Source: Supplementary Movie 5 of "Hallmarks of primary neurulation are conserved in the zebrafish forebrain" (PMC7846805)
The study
The authors use fixed sections and live confocal imaging of zebrafish embryos to examine how the anterior neural plate, the tissue that gives rise to the eyes and forebrain, changes shape, and compare this with neural tube formation in other vertebrates.

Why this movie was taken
To follow the surfaces of individual cells in the living tissue. An otherwise untreated embryo expresses membrane-targeted GFP in all cells (greyscale; cell outlines bright). Single panel, dorsal view, from about the 2 to the 4 somite stage, focused just below the enveloping layer (EVL), the outer epithelium covering the embryo. Yellow dashed line: embryonic midline. Cyan dots: medial superficial cells. Yellow asterisks: neighbouring, more lateral cells. Red asterisks: EVL cells. Acquisition is stated as 15 s per frame; the printed clock, read as h:min:s, runs from 00:00:00 to 01:00:45. No scale bar is visible in the frames seen, and the anterior-posterior direction is not labelled.

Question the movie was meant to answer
How, if at all, do the surface areas of medial cells and of their lateral neighbours change over time?

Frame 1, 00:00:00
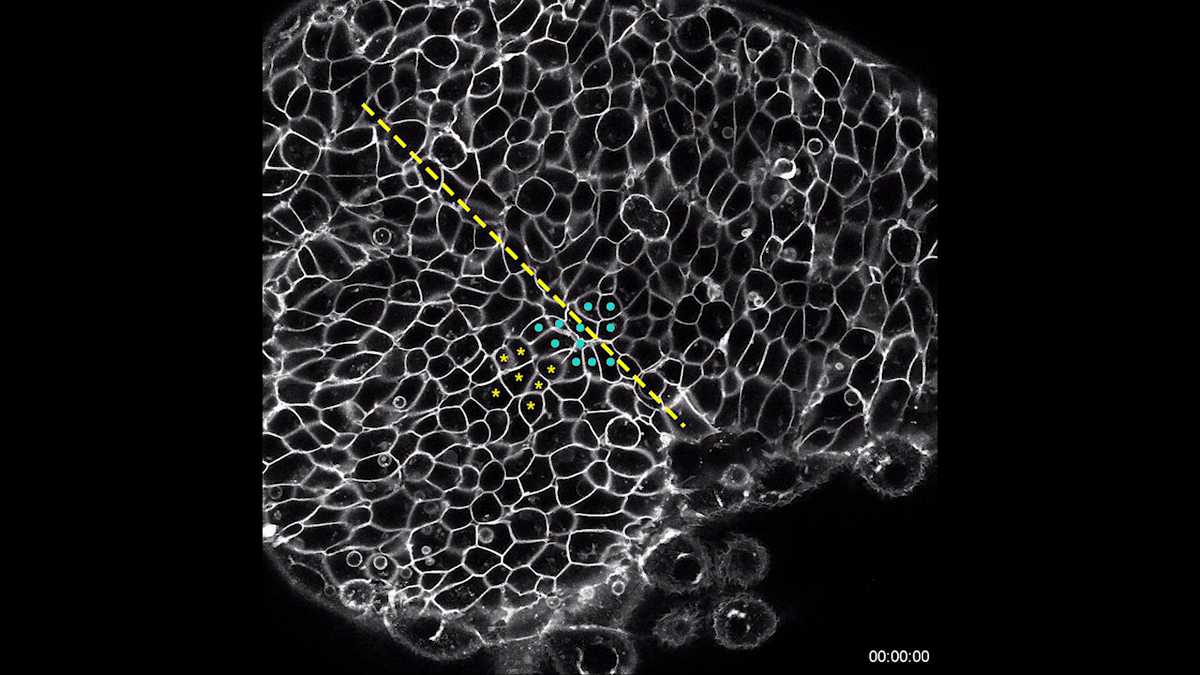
The tissue is the anterior neural plate, the precursor of the eyes and forebrain, seen from above just beneath the EVL. Membrane GFP outlines every cell, so each contour reports how much of that cell lies in the focal plane. Zebrafish neural cells converge on the midline and classically thicken into a solid keel before a lumen opens, whereas in frog and chick actomyosin shrinks the apical faces of selected cells and helps the plate bend. That contrast is softening, because myosin-rich, constricting midline cells have also been described in the zebrafish forebrain (PMC10659374). Following medial cells and their lateral neighbours asks how such constriction is distributed here.

At the start, the plate is a continuous, closely packed sheet with no open groove visible at this depth. The dotted medial cells straddle the midline, and several membranes converge on a bright focus there, where some profiles are already narrow wedges. The starred neighbours, on one side only, mostly show rounder or polygonal outlines. That pattern could mean constriction has begun, but a single optical section could also cut tapered or tilted cells at a narrow level, so change over time must decide. The plate is also proliferating: a peanut-shaped cell off the midline is probably in cytokinesis, and scattered rounded cells may be in mitosis. No EVL cells are marked yet.

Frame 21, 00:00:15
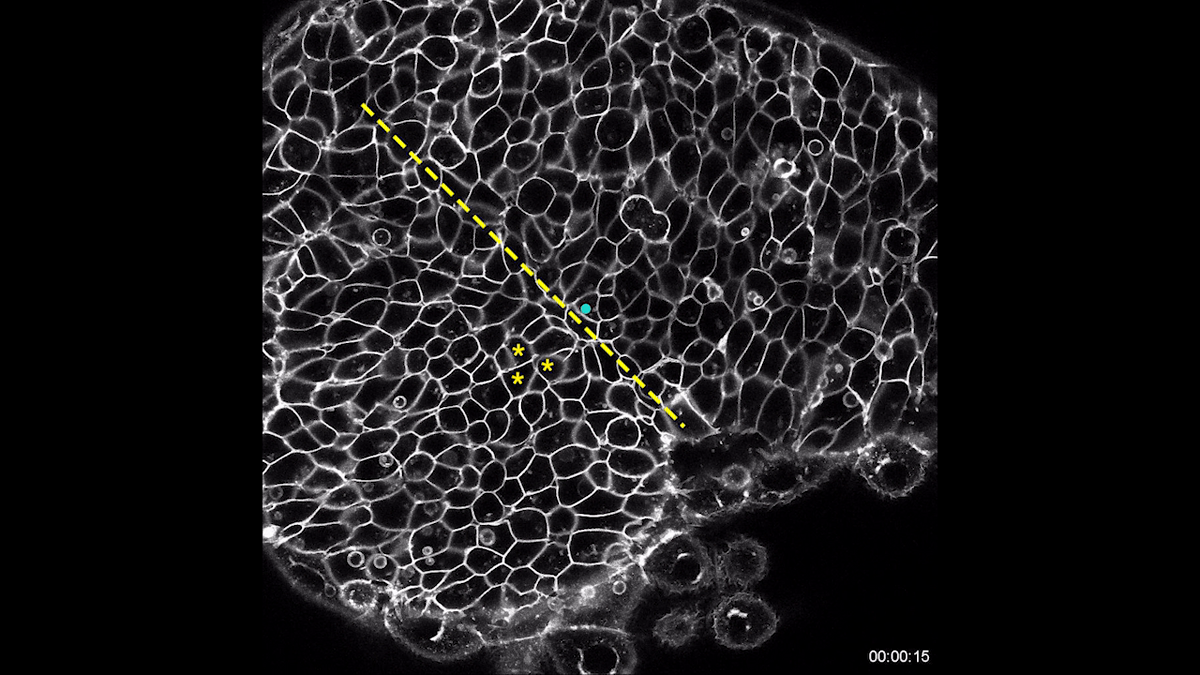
The medial cells and their lateral neighbours have not measurably changed surface area over this interval. The same narrow profiles still meet at the midline focus, and the starred cells keep their polygonal outlines. That is expected, because actomyosin-driven constriction in other epithelia usually takes minutes to tens of minutes, often in pulses, so 15 s could catch at most a fraction of one pulse. Small differences in contour sharpness are as likely to reflect a slight shift of the focal plane. The interval therefore neither supports nor excludes constriction. Only one medial cell and three neighbours are now marked, a change of labelling rather than a loss of cells, since the surrounding sheet is intact.

The peanut-shaped cell looks slightly more pinched at its waist, which fits the earlier reading of cytokinesis, in which an actomyosin ring draws in the cleavage furrow. Its two lobes remain joined in this plane, so division is not visibly complete.

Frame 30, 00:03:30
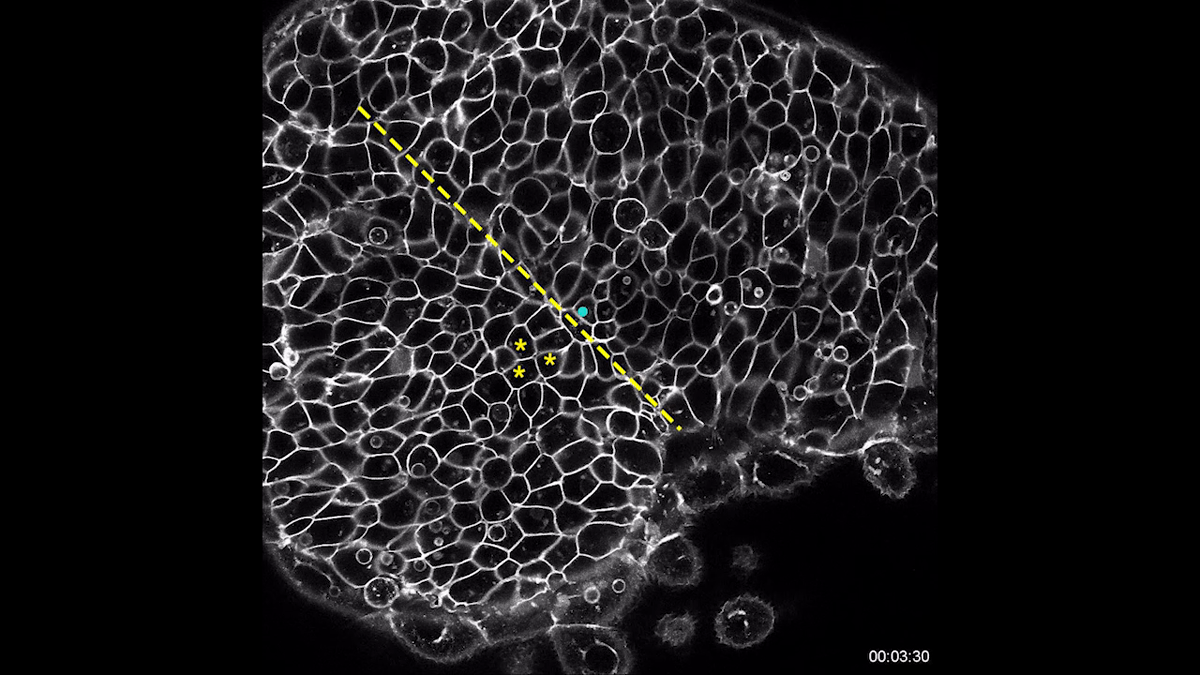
The plate keeps converging and dividing, and one medial cell is already losing surface. A slender wedge beside the midline, dotted at the start, gives up roughly a third to two fifths of its profile while its tip stays at the membrane focus. It may be contracting its apex, although a cell leaving the plane would look the same. The cell that still carries a dot has a clear outline and loses less than a tenth, and the starred neighbours stay broad. Those neighbours draw closer to the dotted cell by about an eighth of their separation, which fits convergence helped by shrinkage of the cells between.

The peanut-shaped cell pinches through by about 02:00 and leaves two rounded daughters of slightly unequal size, which supports the earlier reading of cytokinesis. On the starred side, two more cells have become rounder among their angular neighbours, probably as mitotic cortical tension builds, although a shifting focal plane could add to this. Such rounding and division change a cell's surface area independently of apical constriction.

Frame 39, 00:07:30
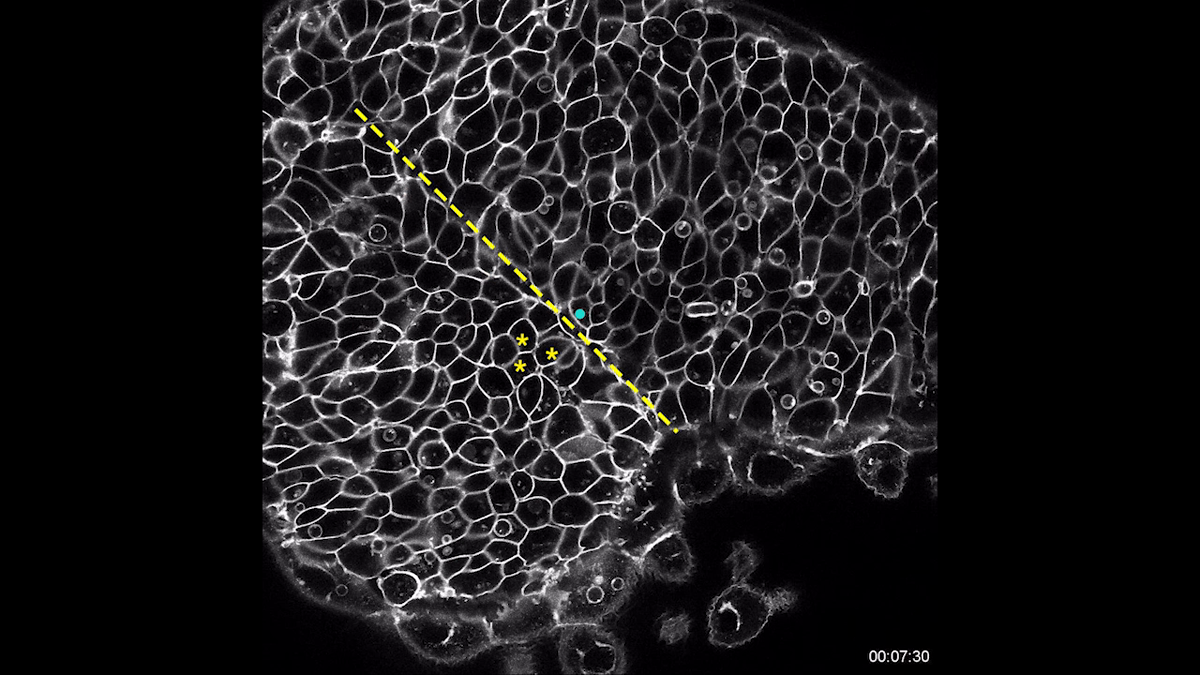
Medial cells are losing their surfaces unevenly as the plate narrows. The slender wedge beside the midline has closed to a line by about 06:00. The cell between it and the innermost starred neighbour shrinks to a small oval with a blurred border, so it is constricting, sinking from the plane, or both. The dotted cell behaves differently: it dips by about a tenth until 05:15, then regains its starting size by 07:30. A pulse of contraction and relaxation could do this, but so could a small change of depth.

The starred neighbours move as a block, keeping their spacing, while their distance from the dotted cell falls by another tenth or so, mostly at right angles to the midline. Two stay close to their former size, and the innermost widens toward the space its medial neighbour gives up. It looks rounder, perhaps entering mitosis. Farther out on the starred side, a few cells gain a diffuse membrane haze, so some area change there reflects depth. Across the midline, a large round cell has elongated slightly, possibly in anaphase, though no furrow is visible.

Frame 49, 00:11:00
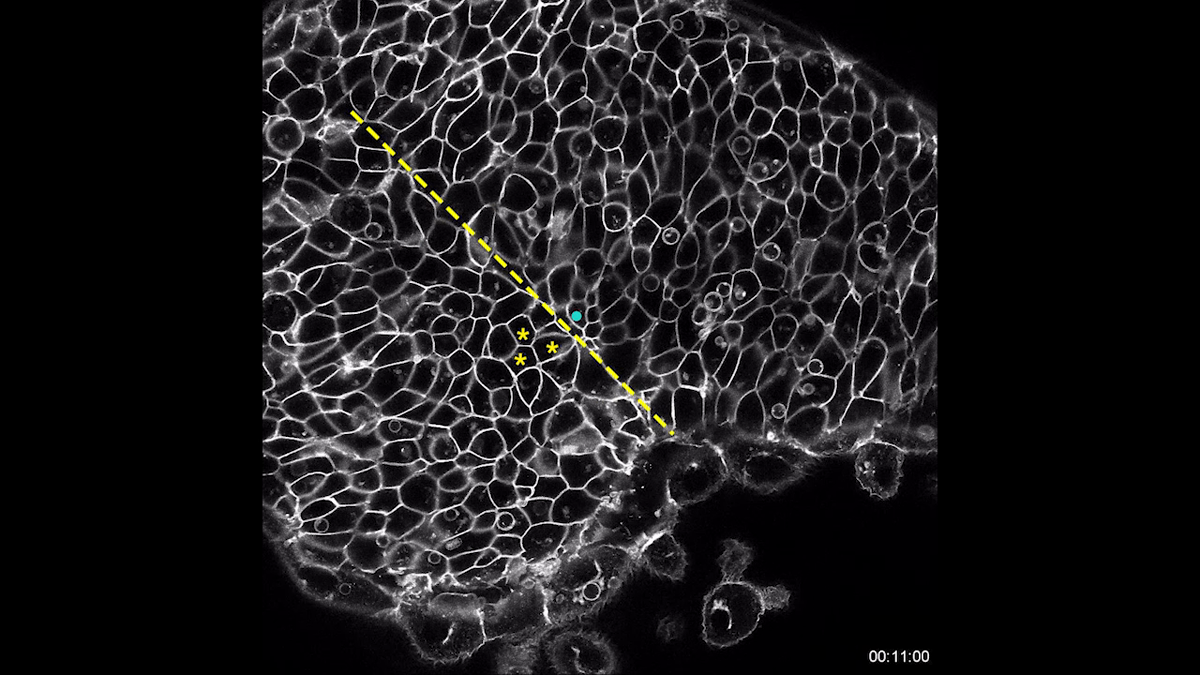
The dotted medial cell now starts a clear loss of surface. It peaks slightly above its starting size at about 08:15 to 09:00, then shrinks by about a fifth before 11:00. Next to it, the small oval cell disappears by about 09:45 and several tiny profiles crowd around the point where membranes converge. Medial cells contracting their apices, probably through actomyosin, would produce this, but sinking or tilted cells could still look similar in one plane.

The plate keeps narrowing, and the starred neighbours' distance from the dotted cell falls by a further 10 to 15 percent, almost entirely at right angles to the midline. Their surfaces do not shrink together: the innermost spreads into the space left by the vanished oval and reaches the focus, while the other two lose only about a tenth. The innermost cell's angular outline makes the earlier suggestion of mitosis look wrong; it is filling space or being pulled. The large round cell across the midline has become irregular without furrowing, which weakens the anaphase reading. Farther laterally on the starred side, a small round cell gives way to two adjoining profiles, possibly a division.

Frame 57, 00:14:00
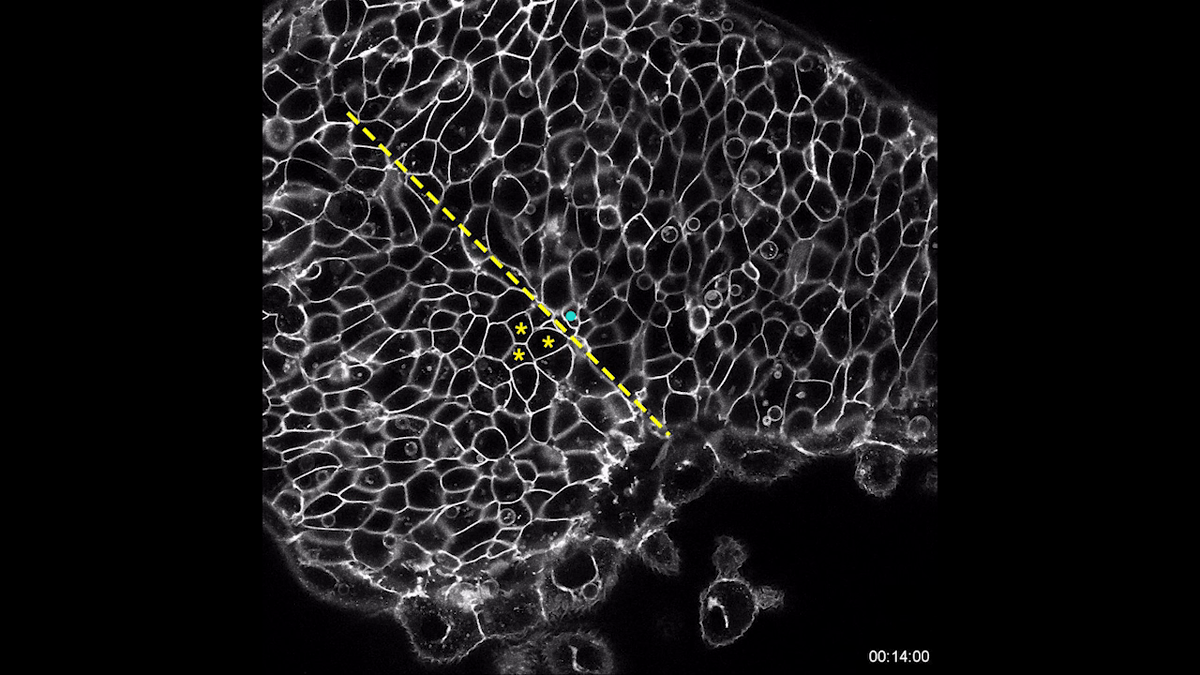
The dotted medial cell keeps shrinking, from an outline that has been traceable throughout. It loses roughly another fifth, ending about a third smaller than at the start, and its bright contour becomes compact at the midline. Cells beside it across the midline shrink too, one of them to a tiny sliver. A group of medial surfaces shrinking together is what apical constriction predicts, although cells sinking below the plane would also look smaller.

The starred neighbours respond unequally while their distance from the dotted cell falls by another tenth or so. The innermost stays large beside the midline, a second is nearly unchanged, and the most lateral of the three loses about a fifth of its profile. Reduction is therefore strongest medially but not absent outside the dotted group. Farther laterally on the starred side, a cell becomes rounder and crisply outlined within about 90 s and stays so, probably entering mitosis; no furrow is visible. Proliferation therefore continues alongside convergence.

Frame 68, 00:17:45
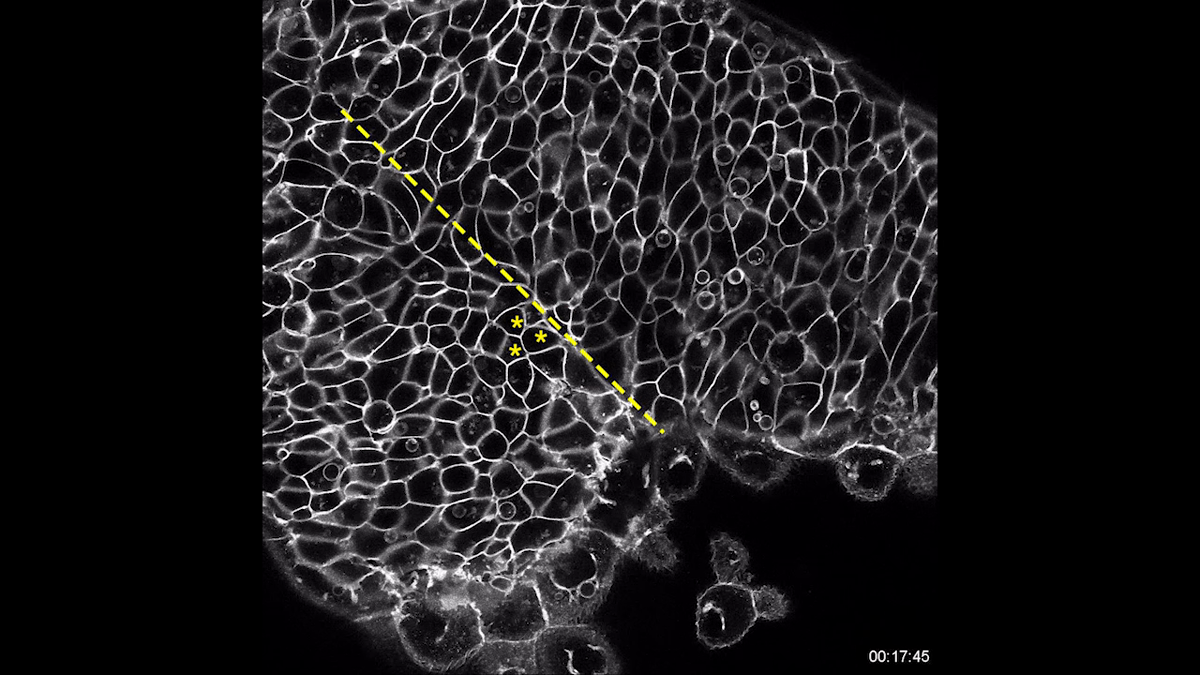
The dotted medial cell keeps a small but clear surface, now little more than half its starting size. Its profile falls by roughly a fifth more, and two cells beside it across the midline remain small as well. The dot is last present at 17:15 and absent at 17:45, but the cell is still there as a closed wedge, so losing the marker does not mean the surface has vanished. Continued apical constriction would explain the decline, although sinking could contribute.

The three starred neighbours hold their outlines here without measurable shrinkage, in contrast with the medial cell. Their approach has slowed: the innermost keeps roughly its distance from the midline, and the other two edge closer. Farther laterally on the starred side, a hazy, ragged profile becomes a crisp circle, and another cell rounds across the midline. Both may be preparing to divide, since neuroepithelial cells typically round up near the apical surface, though the first also changes depth. The cell I earlier thought was entering mitosis appears angular again with no visible furrow, which weakens that reading.

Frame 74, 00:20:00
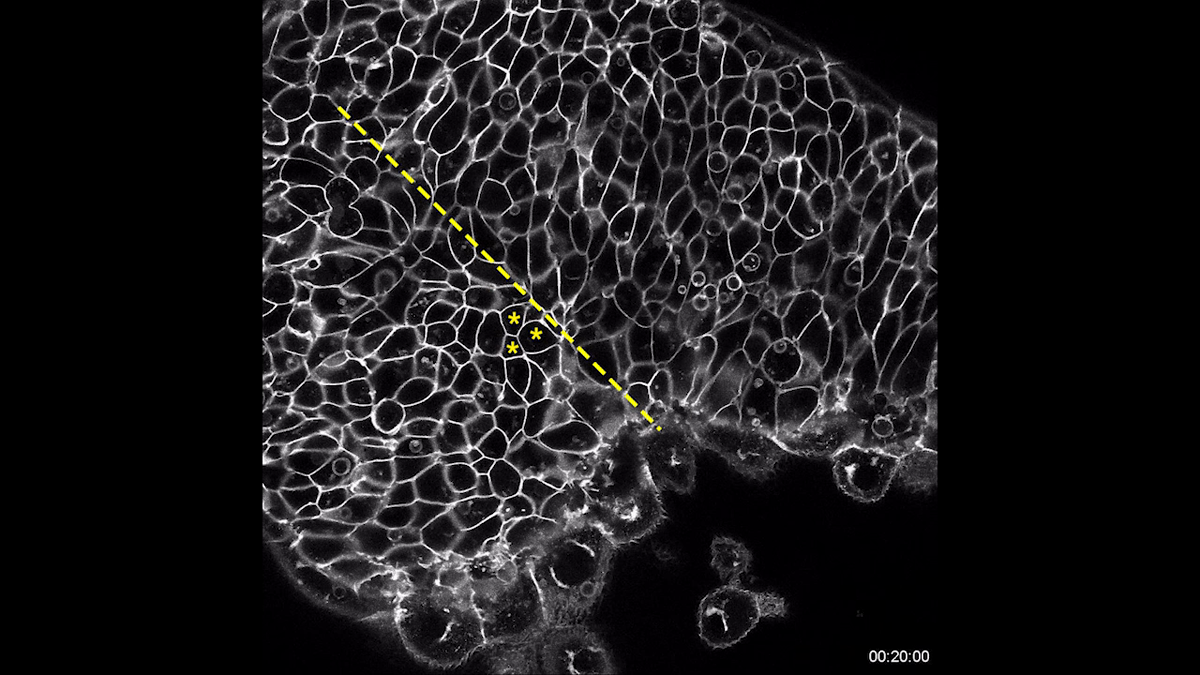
Medial surfaces collapse further although their dots have gone. The cell dotted until 17:15 can still be followed: it keeps about half its starting area at 18:30, then narrows to a slim wedge by 20:00. Cells beside it across the midline narrow with it, and bright membrane gathers where they meet. Apical constriction of a cluster would look like this, though cells drawn below the plane would too.

The starred neighbours have nearly stopped at the midline, while more lateral cells on both sides still move inward. Two of the three keep broad outlines, but the most lateral loses roughly a quarter of its profile and becomes a small polygon between larger cells. Shrinkage is therefore not strictly confined to cells on the midline.

Farther along the midline on the starred side, a large round cell becomes indented from about 18:45 and is clearly peanut-shaped by 20:00, so it is probably in cytokinesis, with its lobes still joined. The crisp round lateral cell noted before stays round without a furrow, consistent with mitosis still under way.

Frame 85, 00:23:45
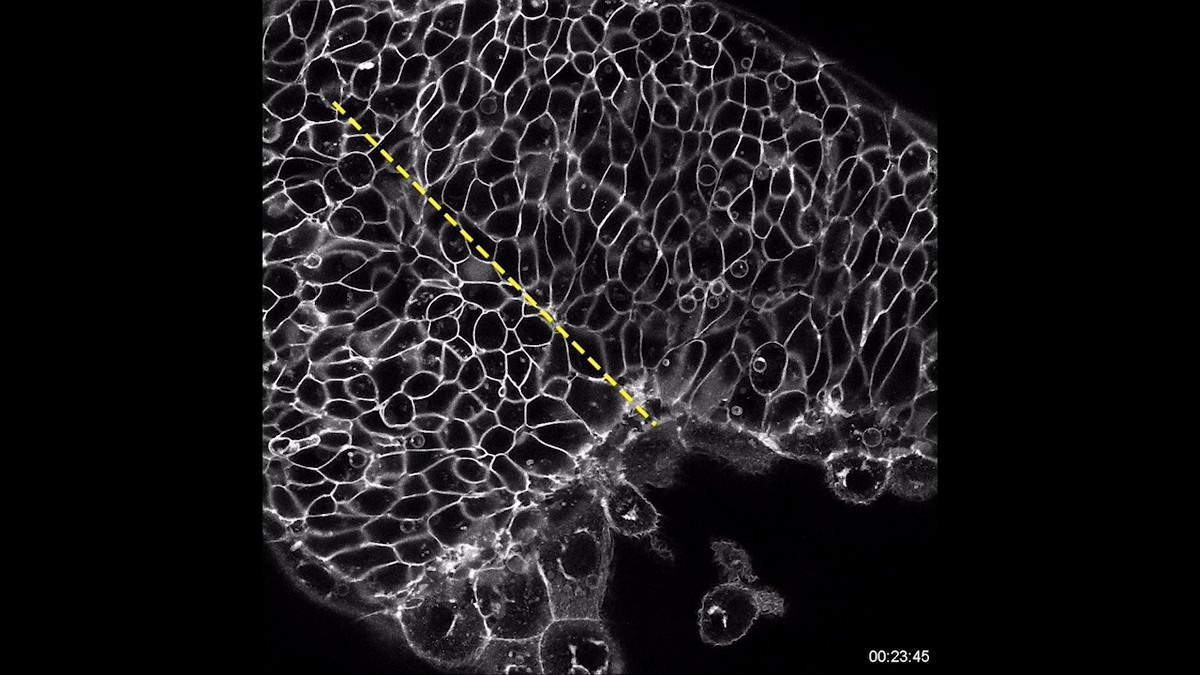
The medial cluster closes to a point. The formerly dotted cell becomes a sliver beside the midline, its neighbours across the midline shrink to small rings and threads, and by 23:45 only converging membranes mark the place. That is the end point expected if these cells constrict their apices, probably through actomyosin, or leave the surface as they do so.

The starred trio, marked until 22:30, holds its position beside this focus while flanking tissue keeps advancing. The innermost stays large and another keeps its area, whereas the most lateral has fallen to about half its starting profile. An unmarked cell lateral to the trio becomes large and round, so the neighbours are diverging rather than all staying constant.

Depth also matters. A midline cell near the former trio has turned hazy, as if its surface were being grazed, so area changes there are ambiguous. The peanut-shaped cell separates into two closed daughters by about 21:45, which confirms cytokinesis. The round lateral cell is slightly less circular, still without a furrow.

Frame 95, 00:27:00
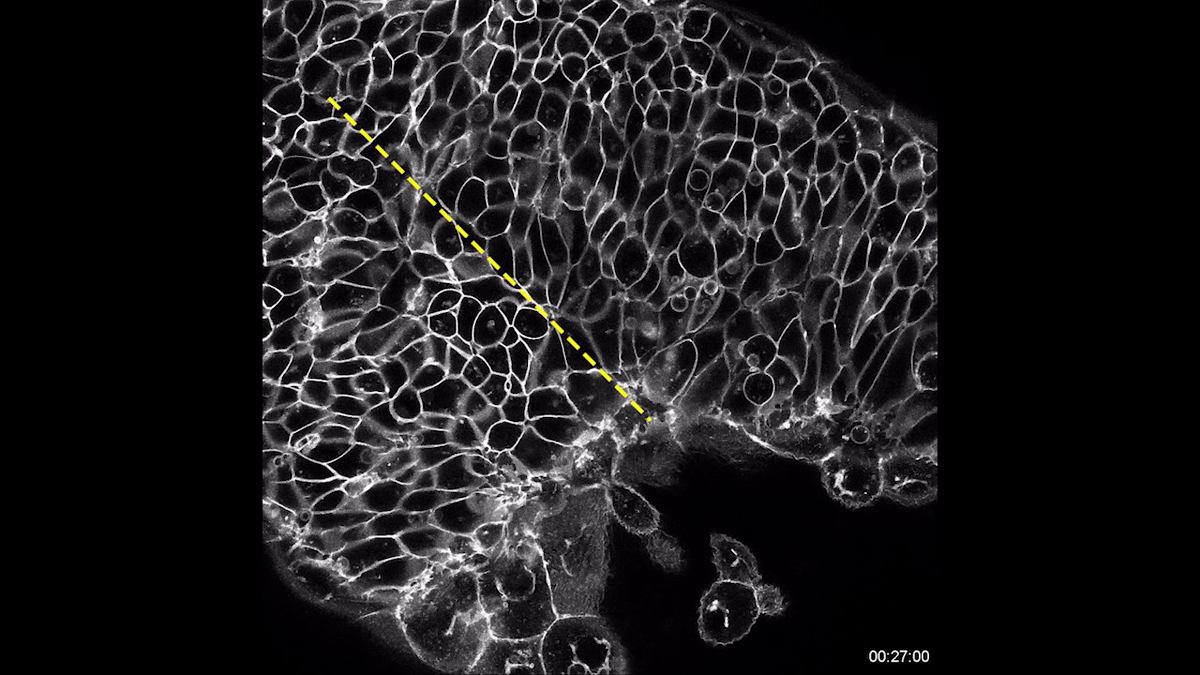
Surface loss now reaches cells just outside the former medial cluster. Two of the formerly starred cells, recognisable by their unchanged arrangement, narrow beside the focus: the more lateral is a small wedge by 27:00, and its neighbour falls to around half its earlier profile by 26:00. The innermost starred cell and a large unmarked cell lateral to the group instead stay broad and become rounder. The shrinking cells sit between two swelling ones, so they could be contracting or simply squeezed out of this plane. Both halves of the plate keep converging throughout, with lateral cells coming about 5 percent closer.

Across the midline, near the tissue edge, a large round cell divides: it lengthens by 24:45, is pinched into two joined lobes by 25:30 and forms two rounded profiles by 27:00. A contractile ring probably closed the furrow. The long-rounded cell on the formerly starred side becomes pear-shaped against a separate oval neighbour, still with no furrow, so its mitosis remains unproven.

At the plate's edge, a large, probably EVL, cell loses its dark interior and shows a textured surface, so the plane now grazes it and areas nearby remain unreliable.

